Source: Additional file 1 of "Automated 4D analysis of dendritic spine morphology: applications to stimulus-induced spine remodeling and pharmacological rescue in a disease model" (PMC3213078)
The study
The authors set up an automated 3D tracing method (Imaris Filament Tracer) for measuring dendritic spines and other dendritic protrusions in cultured neurons, and use it over time in live neurons given the growth factor BDNF.

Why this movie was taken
It is an example of following individual protrusions in one live neuron. A rat hippocampal neuron, 12 days in culture, expresses Lifeact-ruby, a red fluorescent protein fused to a small actin-binding peptide, shown here in white/grey. It was treated with BDNF (100 ng/ml) immediately before imaging. Confocal z-series (0.15 µm steps) were taken every 5 min for 1 h and deconvolved; the file has 12 frames. Left panel: Lifeact-ruby signal alone. Right panel: the same field with the computer-generated trace on top, apparently in the paper's usual colours, dendrite shaft red and protrusions blue. The trace is software output, not fluorescence. No clock or scale bar is visible.

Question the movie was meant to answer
Can individual dendritic protrusions be followed over an hour after BDNF is added, and what, if anything, happens to their number, position and shape?

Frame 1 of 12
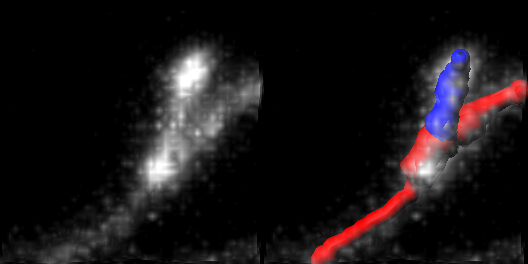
This short stretch of hippocampal dendrite carries one prominent protrusion whose F-actin is concentrated at its tip. Lifeact-ruby binds actin filaments, so the bright tip, joined by a dimmer neck to a faint shaft, suggests a spine-like head on a stalk, although a filopodium with an actin-rich end would look similar at this resolution. A second F-actin accumulation sits at the shaft near the protrusion's base. The software counts it as a swelling of the dendrite, but it could be an actin patch, a stubby spine, or a protrusion pointing along the optical axis.

At 12 days in culture, hippocampal neurons are generally building synapses, and mobile filopodia coexist with early spines. Actin assembly pushes such protrusions out and enlarges their heads, while severing and depolymerization allow them to shrink. In other work, BDNF acting through its receptor TrkB engages Rho-family GTPases and cofilin regulation, which can reshape this actin within minutes to hours.

The experiment asks whether protrusions emerge, vanish, move or change shape over the next hour. BDNF has only just been added, so this frame is close to a starting state, but without a pre-treatment image or an untreated neuron, later changes cannot be attributed to BDNF from this movie alone.

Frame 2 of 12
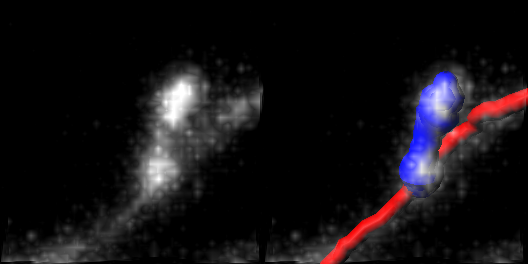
The protrusion is shortening: its F-actin-rich head has moved about a quarter closer to the basal actin accumulation within about five minutes, and its tip reaches about a sixth less far. The basal accumulation has barely moved, so drift of the whole field does not explain this. The shaft beyond the protrusion has swung the same way by roughly half as much, so the dendrite is flexing, and tilt along the optical axis could add to the apparent shortening. Partial retraction remains the simplest reading: actin disassembly or rearward flow outpacing assembly at the tip, perhaps with myosin II pulling.

The head keeps its dense Lifeact-ruby signal, so the protrusion has shortened without yet losing its head. The basal accumulation looks somewhat dimmer, which may reflect filament turnover or a change in focus.

The software now assigns that accumulation to the protrusion instead of the shaft, so the traced protrusion lengthens while the actin head moves inward. That is a reassigned base, not growth. Such motility is common in young protrusions without added BDNF, so its cause remains open.

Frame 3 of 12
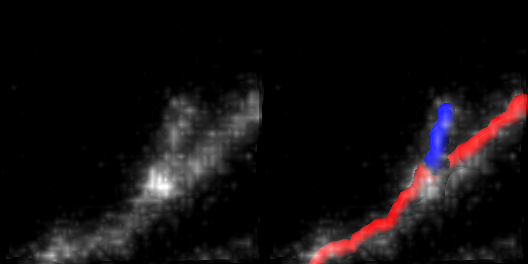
The protrusion has lost most of the F-actin from its head within about five minutes, and its tip has come in by about a further sixth. Only a faint, slender process with weak Lifeact-ruby signal remains, while the basal accumulation stays bright. Signal where the head stood has fallen by more than half, whereas the shaft beyond the protrusion has dimmed only slightly, so display scaling cannot explain the loss.

Net filament disassembly could do this: in other work most spine actin belongs to a pool that turns over in under a minute, with a smaller stable pool lasting about 17 min [PMC4122166], so a modest excess of disassembly would quickly empty a head. The head's actin may instead have flowed back, but the basal accumulation has not brightened to show its arrival. The head may also have tilted out of the imaged volume. Lifeact reports filaments, not membrane, so a head poor in actin could still be there.

The shaft below the protrusion looks stronger, but the part beyond it does not, which suits a change of focus or tilt along the dendrite. The software traces a thin, headless protrusion and returns the basal accumulation to the shaft, so part of its shortening is reassignment.

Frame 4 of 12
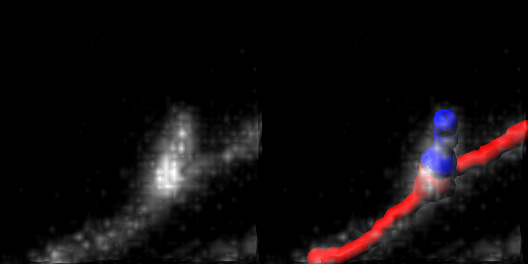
The protrusion keeps shortening, and its remaining F-actin is packing into the stalk. Lifeact-ruby now forms a denser, tapering column rising from the bright basal accumulation, but its tip lies about a fifth closer to that accumulation than five minutes ago. Signal in the lower half of the stalk has risen by nearly half while signal further out has fallen, so the summed signal along the stalk is about unchanged. That fits rearward flow or compaction of filaments already there as well as new branched assembly at the base. Arp2/3 and myosin II are both found in dendritic filopodia, with myosin II enriched at the base [PMC9998662], but neither is labelled here.

The shaft beyond the protrusion has swung away by a large fraction of the protrusion's length, so the dendrite is flexing and a tilting protrusion could account for part of the change.

The densest actin remains at the base, opposite to the tip-heavy arrangement of frame 1, so the original head has not re-formed. The software draws a small knob at the tip and a wide foot, but the fluorescence shows only modest signal where it places the knob. Its slightly longer trace is not growth.

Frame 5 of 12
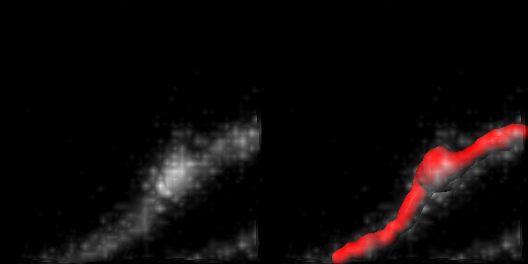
The protrusion has withdrawn, completing a stepwise shortening. Where a short actin column stood about five minutes ago, only scattered weak Lifeact-ruby signal remains, and a broad accumulation persists at the old base. The software now traces no protrusion and counts that accumulation as a dendritic swelling.

Full retraction fits best. The basal accumulation has itself dimmed by about a fifth, so the missing actin has not visibly piled up there, which favours net filament disassembly over simply pulling filaments into the base. Myosin II may assist, but in other work hippocampal protrusions still extend and retract, and do so more often, when myosin IIB is depleted [PMC3162601]. Lifeact cannot exclude a thin membrane process left without filaments, or one tilted out of view.

The shaft beyond the protrusion looks somewhat brighter while the part below does not. Some actin could have spread along the shaft, but focus or tilt could do the same. Dimming of the whole image would not by itself hide an actin-rich protrusion beside a brighter shaft, so the loss looks real.

The persistent basal actin could seed regrowth, but that is a guess. Such turnover is common in young dendrites, with or without BDNF.

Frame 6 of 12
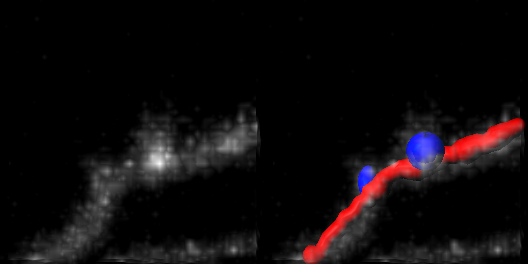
The dendrite has bent sharply, and a new weak bulge sits on the bend, but no stalked protrusion has regrown. Below the old protrusion site the shaft has swung sideways about twice as far as the F-actin accumulation has moved, while the shaft beyond it has moved little. The dendrite has therefore flexed rather than drifted as a whole. An attachment or a contacting neurite could have pulled it, or tension along the shaft could have been released; neither is visible.

The old accumulation is tighter than five minutes ago, with faint, diffuse signal on its outer side. That could be thin actin starting to push outward, or out-of-focus light. The software now calls it a rounded, stubby protrusion instead of a shaft swelling, yet its total signal has not grown, so most of the apparent gain is reclassification.

The second, small traced protrusion sits at the bend, where weak actin signal bulges sideways. A local actin patch could be starting a protrusion there, but bending or tilt could itself expose a bump, and the signal is barely above its surroundings and needs to persist. A rising protrusion count is therefore not yet evidence of a BDNF response.

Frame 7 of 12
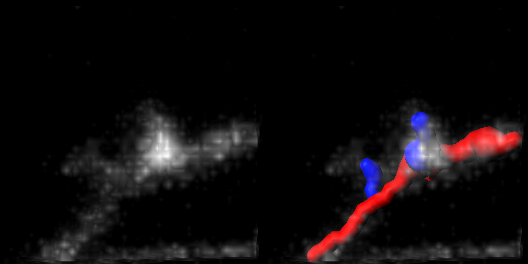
The dendrite is building F-actin outward at two sites. At the old protrusion's base, the accumulation has become larger and brighter, and Lifeact-ruby now tapers from it away from the shaft. The lower shaft has not brightened, so scaling alone cannot explain this local gain. Renewed assembly is likely, probably branched filaments pushing from the persistent base, although tilt could contribute. The outer edge reaches little beyond frame 6's faint haze, so actin has filled that region more than extended it. The software draws a knob above a wide foot, but the fluorescence shows no separate bright head.

At the bend, the weak bulge has persisted and become a broad, faint extension away from the shaft, strengthening the case for a new protrusion. Its signal reaches beyond the traced tip, so the software probably underestimates its length. Its low, diffuse actin would suit an exploratory filopodium or small lamellar outgrowth. Whether BDNF drives either change remains open.

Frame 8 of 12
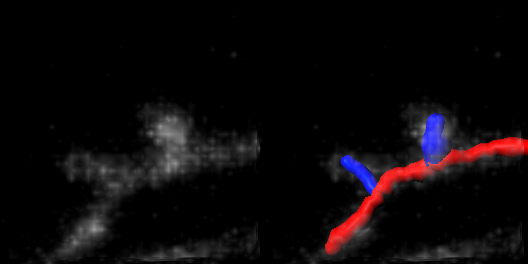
The larger protrusion has shifted its densest F-actin outward, away from the shaft. Lifeact-ruby was concentrated at the base about five minutes ago; signal there has fallen by about half, while signal further out has risen by roughly a third, so the peak now lies partway along a broad column. The outer edge has hardly advanced, so actin was redistributed within the protrusion more than the protrusion lengthened. Filaments lost at the base with new branched assembly further out would do this, and could be an early step toward a head.

The adjoining shaft beyond the protrusion has dimmed by nearly as much as the base, whereas a stretch of lower shaft has clearly brightened. Tilt or focus along the dendrite may therefore explain part of the basal loss, though not the gain further out.

At the bend, the extension persists for a third frame with a blunter, better-defined end, favouring a real protrusion. Its fluorescence reaches about as far as before, so the longer trace mostly corrects frame 7's underestimate. Both protrusions persist, but their link to BDNF remains untested.

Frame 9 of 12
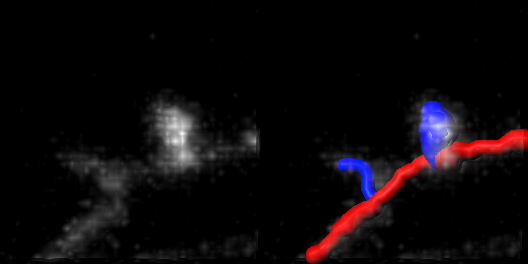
The larger protrusion is concentrating F-actin along most of its length, becoming a thick, stubby spine-like structure. Lifeact-ruby now forms a dense column whose main peak stays away from the shaft, extending the outward shift of frame 8, while a second bright spot near the base shows that the dimming there has partly recovered. Net branched assembly, probably Arp2/3-driven, with filaments stabilised against cofilin, could produce this. Signal in the outer part rises by about 60%, whereas the protrusion gains only about a tenth in length, so the change is mainly filling, not elongation. No narrow neck separates a head, so the wider trace does not establish a mature mushroom spine.

The lower shaft and neighbouring neurite have dimmed and the shaft beyond the protrusion has not brightened, so display scaling does not explain the gain, though tilt could contribute. The protrusion's enrichment relative to the shaft has clearly increased.

At the bend, the extension persists with slightly weaker actin and similar reach. Its newly hooked trace follows faint signal, while the shaft trace cuts across the fluorescent bend, so its traced shape and length are uncertain.

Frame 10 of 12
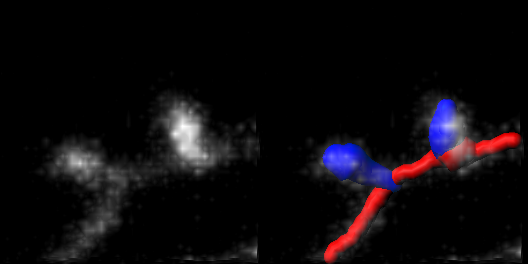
The protrusion at the bend has gathered F-actin at its outer end, giving it a spine-like form for the first time. Lifeact-ruby now makes a distinct accumulation there, joined to the shaft by a dimmer stalk, where only diffuse signal lay about five minutes ago. Its peak has more than doubled while the nearby shaft is unchanged, so display scaling cannot explain it, though tilt or focus could contribute. The fluorescent end also reaches about a quarter further from the shaft; a brighter edge inflates that, but some extension is likely. Local Arp2/3-branched assembly probably outpaced disassembly, which would both push the tip and widen a filopodium-like process into a head.

The trace also gains a head and a thick stalk, but part of its change comes from the shaft trace following the bend again.

The larger protrusion stays densely filled, its separate bright spots now merged into one column. Its narrower trace therefore does not mean it lost actin. One frame cannot show that the new head is stable, or that BDNF caused it.

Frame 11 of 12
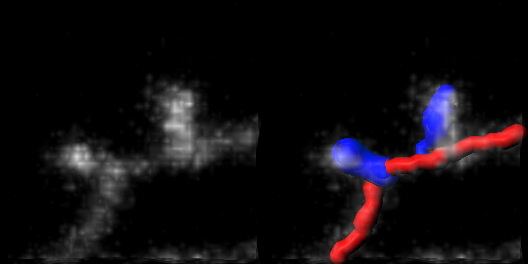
The larger protrusion is lengthening and spreading its F-actin, while the one at the bend has kept its new head. Lifeact-ruby in the larger protrusion changes from a bright, thick mass to a dimmer, patchy column running nearly evenly from shaft to tip. Its brightest signal falls by about a third, but the total beyond the base does not fall, so the actin has been redistributed more than lost. The tip has advanced about twice as far as the nearby shaft shifted, leaving the protrusion longer by roughly a seventh. Filaments growing at the tip while the dense mass disassembles or flows apart would do this, though tilt could contribute. The dense mass of frames 9 and 10 was therefore not yet a stable head. The traced narrow foot lies beside the fluorescent base and is no evidence of a neck.

The bend head and nearby shaft have not dimmed, so display scaling does not explain the thinning.

At the bend, the head is more compact and slightly brighter beyond a dimmer stalk, supporting frame 10's spine-like reading. Two frames suggest persistence, not maturity, and BDNF's role remains untested.

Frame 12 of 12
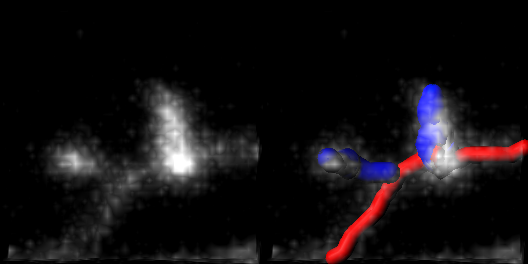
The larger protrusion has rebuilt dense F-actin from its base and has lengthened again. Lifeact-ruby now peaks where the protrusion meets the shaft and tapers toward the tip, and signal further out has risen by about half. The tip has stayed in place while the shaft at its base moved away, so the protrusion is longer by about a sixth, and by about a third over the last ten minutes. A tip held by an adhesion while the dendrite flexed could do this, as could continued assembly; the movie cannot separate them. The base-heavy pattern resembles frame 7, suggesting repeated assembly at a persistent basal site, probably of Arp2/3-branched filaments, though tilt could stack signal there. It argues against a stable, actin-rich head.

At the bend, the protrusion keeps its head for a third frame, about as bright and as wide as before although the lower shaft has dimmed. The thinner trace therefore does not show shrinkage.

Over the hour, one protrusion lost its head, withdrew and re-formed near the same base, while a second emerged and lasted. Individual protrusions can be followed, but without a control their turnover cannot be attributed to BDNF.

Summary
Dendritic protrusions are held out by actin filaments that turn over continually, so their form reflects a balance between assembly and disassembly. Lifeact-ruby shows this balance shifting between five-minute frames. Counting frame 1 as 0 min, one protrusion began with an actin-rich head on a dimmer stalk. It then retracted in steps, losing about a sixth to a fifth of its reach in each interval to 15 min. The head was largely gone by 10 min, the remaining actin packed into the stalk at 15 min, and at 20 min only a basal accumulation was left. From about 30 min actin built up again near that base. It shifted outward at 35 min and formed a dense column at 40–45 min. The protrusion then lengthened by about a third between 45 and 55 min, its actin first spreading out (50 min) and then building up from the base (55 min).

A second protrusion appeared at a bend in the shaft: a doubtful bulge at 25 min as the dendrite flexed, a diffuse extension by 30 min, and an actin-rich head from 45 min that lasted to the end. Branched assembly, cofilin severing and myosin II pulling are possible mechanisms, but none was measured. Tilt, focus and display scaling may exaggerate some changes, and Lifeact expression can itself alter the growth of cultured hippocampal neurons [PMC5690639].

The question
The movie answers this partly. Individual protrusions can be followed for about an hour, but not with unbroken certainty: the larger one has no traced stalk at 20 min (frame 5), so its later form could be regrowth or a new protrusion at the same site. Clearly visible protrusions went from one (frame 1) to none (frame 5) to two (frames 7–12). Their spacing along the shaft stayed roughly constant once both were present, although the dendrite itself flexed (frames 4 and 6). Length and shape changed strongly (frames 1–5 and 7–12). Some traced changes in number, length and width reflect the software reassigning the base or missing faint signal (frames 2, 4, 6, 7, 9 and 12). One short dendrite, with no pre-treatment or untreated recording, cannot show whether BDNF caused any of this. The paper's two companion recordings are also BDNF-treated; in them a stubby spine and a headed protrusion last while thinner processes extend or retract, so they are not controls.

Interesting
1. A basal actin accumulation outlasted the stalk (frame 5), and actin built outward from near it later (frames 7 and 12). It could be a lasting assembly site, perhaps under a synaptic contact. Actin patches in dendrite shafts have been proposed as outgrowth points for filopodia [PMC5435805]. Moderately sure of the site's persistence, less so of its role, since it dimmed at frame 8. Test: co-image PSD-95, a presynaptic marker and a membrane marker, and block Arp2/3 with CK-666.

2. Filling and lengthening were partly separated in time: the larger protrusion gained actin with little added length (frames 8–10), then lengthened while its densest actin spread (frame 11). Filling may come first and supply filaments for extension, or an adhering tip may have been stretched as the shaft moved (frame 12). Moderately sure of the order, because tilt could mimic it. Test: faster imaging with a membrane or volume marker, plus photobleaching of labelled actin.

3. The second protrusion appeared in the same interval as the shaft bent sharply (frame 6), and gained an actin-rich end about 15 min after it became clear (frames 7–10). An adhering protrusion might pull on the shaft, or bending might expose or promote it. Low confidence from one case. Test: track many bends and protrusions, label axons, and cut single protrusions by laser to look for recoil.

